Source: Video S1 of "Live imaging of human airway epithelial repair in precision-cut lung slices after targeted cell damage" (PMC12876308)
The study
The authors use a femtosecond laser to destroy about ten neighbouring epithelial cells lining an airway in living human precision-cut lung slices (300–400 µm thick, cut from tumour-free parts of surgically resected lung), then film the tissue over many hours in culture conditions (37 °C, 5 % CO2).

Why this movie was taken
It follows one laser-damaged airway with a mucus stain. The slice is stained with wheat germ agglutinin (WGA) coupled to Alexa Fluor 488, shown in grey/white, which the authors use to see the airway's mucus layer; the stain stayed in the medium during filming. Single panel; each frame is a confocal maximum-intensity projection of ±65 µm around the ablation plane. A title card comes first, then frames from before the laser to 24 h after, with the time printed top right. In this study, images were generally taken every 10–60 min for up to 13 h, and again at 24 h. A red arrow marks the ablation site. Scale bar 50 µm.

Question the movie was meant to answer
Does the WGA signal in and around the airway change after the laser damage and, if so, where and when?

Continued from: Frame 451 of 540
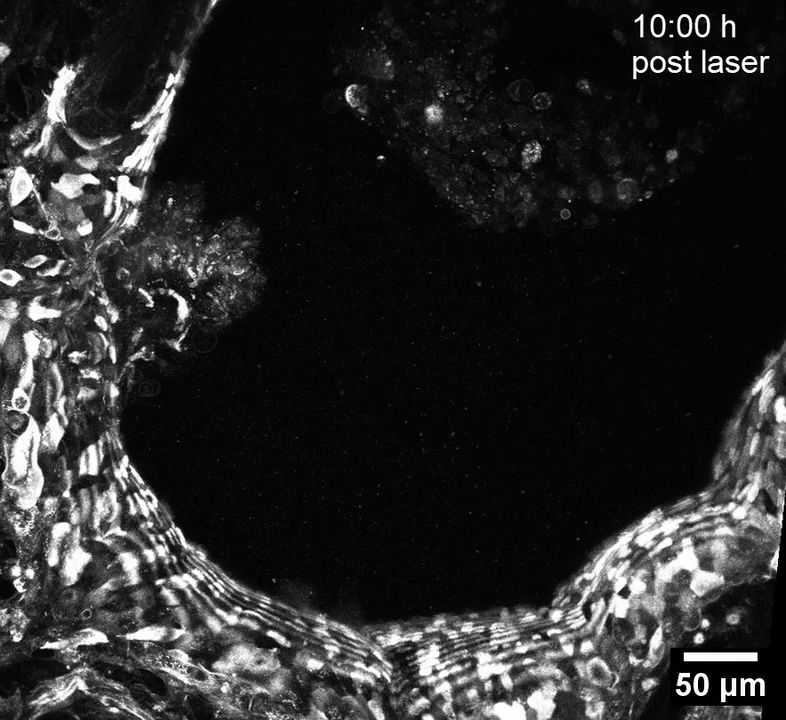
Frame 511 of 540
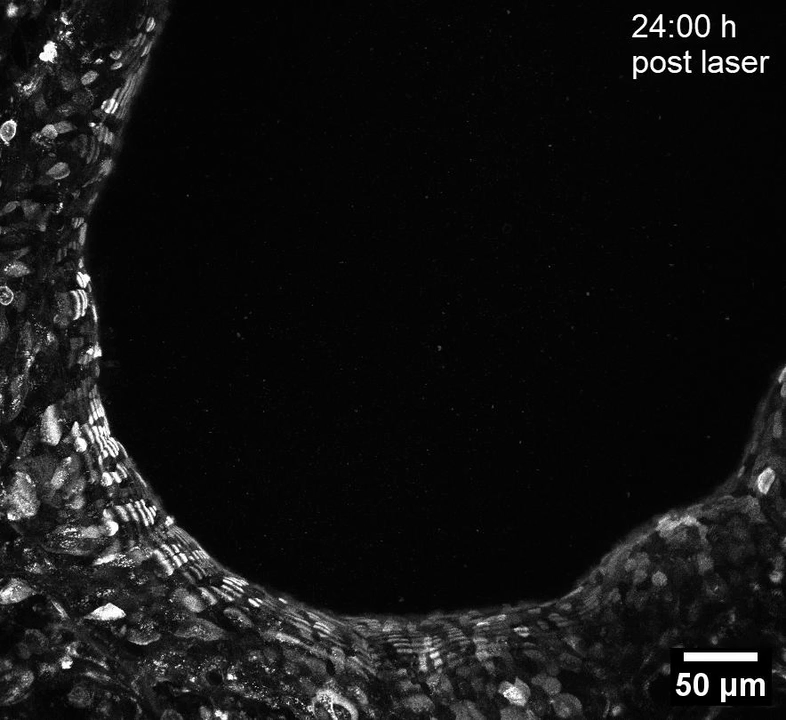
The injured epithelium loses most of its labelled tuft and, by 24 hours, appears to have a continuous surface again. The tuft still extends about 14 µm until 11 hours, but by 12 hours its outer granular part and the beaded strand are gone, and its area falls by about 60 %, while nearby wall cells keep their positions, so this is detachment rather than drift. The loosened attachment probably gave way, perhaps helped by cilia, medium flow or repair underneath. A smaller, lobed remnant persists at 13 hours, over a bed that still lacks a full-strength band. The killed cells did not leave with the tuft: the companion nuclear film (Video S2) still shows their bright nuclei on the wound at 13 hours.

At 24 hours no flap remains, and a smooth WGA-labelled edge with short striped patches spans the former wound region. The nuclear film now shows almost none of the bright nuclei and an unbroken layer of dim ones, so neighbouring cells probably relined the wound and the dead layer was cast off between 13 and 24 hours. That strengthens the relining suggested at 9–10 hours. However, closure fell within an 11-hour gap; individual cells no longer match, the opposite tissue has vanished and signal is dimmer overall. A different focal plane could therefore contribute, and WGA alone cannot distinguish renewed mucus from cell-surface glycans.

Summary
The human airway epithelium keeps a glycan-rich surface of secreted mucus, tethered mucins, cilia and glycocalyx, and closes gaps by cell movement, with proliferation replacing lost cells. Before injury, WGA marked a continuous lining; the lumen was clear except for a granular cell mass opposite the target. The laser broke that lining locally, leaving a thin, patchy rim at 10 min and no burst of labelled mucus. From about 30 min, strands lifted off the upper wound. By 3 h they formed a tethered flap with a granular tuft. A companion nuclear-stain film of what appears to be the same airway (Video S2) shows the killed nuclei staying on the wound through 13 h and none in the tuft, so the tuft is probably mucus, lifted surface coat and membrane fragments rather than packed dead cells. It grew unevenly to 11 h, then lost about 60 % of its area by 12 h; a remnant stayed at 13 h. The band edges showed no clear advance through 5.5 h, but at 9–10 h thin profiles lined up beneath it, a possible start of relining. At 24 h a smooth, labelled edge spanned the wound and the nuclear film showed an unbroken cell layer. WGA did not show migration directly.

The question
Yes, partly answered. WGA signal was lost at the wound immediately after ablation (frame 75) and stayed thin and broken at 10 min (frame 91). Labelled, nucleus-poor material then built up on its lumen side (frames 151–451), clearly at 3 and 5.5 h (frames 271 and 345), and was mostly shed by 12 h. It could be slowly released mucus, peeled surface or both. A continuous labelled edge was back at 24 h (frame 511), so a surface coat probably returned between 13 and 24 h, as the dead layer left. The intact wall showed no gain or loss separable from drift. The movie cannot prove mucus restitution: the final recovery was not filmed, focus and overall brightness differ, and WGA also binds cilia, cell surfaces, matrix and leaky cells.

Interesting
1. The tuft stayed attached for hours, then lost most of itself between the 11 and 12 h images, while the killed nuclei stayed behind until after 13 h. Surface material and dead cells therefore left separately. I am confident of the detachment, less of the tuft's nature, because the nuclear film spans less depth. In another airway of this study (Video S3) the killed cells themselves came off between about 5 and 7 h. MUC5AC and MUC5B labelling with membrane and death dyes, with or without a secretion inhibitor or ciliary block, would test this.

2. At 24 h, many cells behind the lining carry granular WGA label, where earlier cells often showed smooth fill or nuclear outlines. Surviving cells may have endocytosed lectin, or different cells may be in focus. Confidence is low to moderate. A short WGA pulse, lysosome marker, viability dye and endocytosis inhibitor would separate these.

3. The mass opposite the wound moved into the lumen over hours and was gone at 24 h, also in the nuclear film, where its nuclei stain as strongly as laser-killed ones. It may be a mass of dying cells that detached, or it may have left the focal range; airway narrowing is unlikely because the lower wall did not follow. I am sure it disappeared, not why. Deeper stacks with fiducial beads and a death dye, filmed from 13 to 24 h in ablated and unablated slices, would tell.

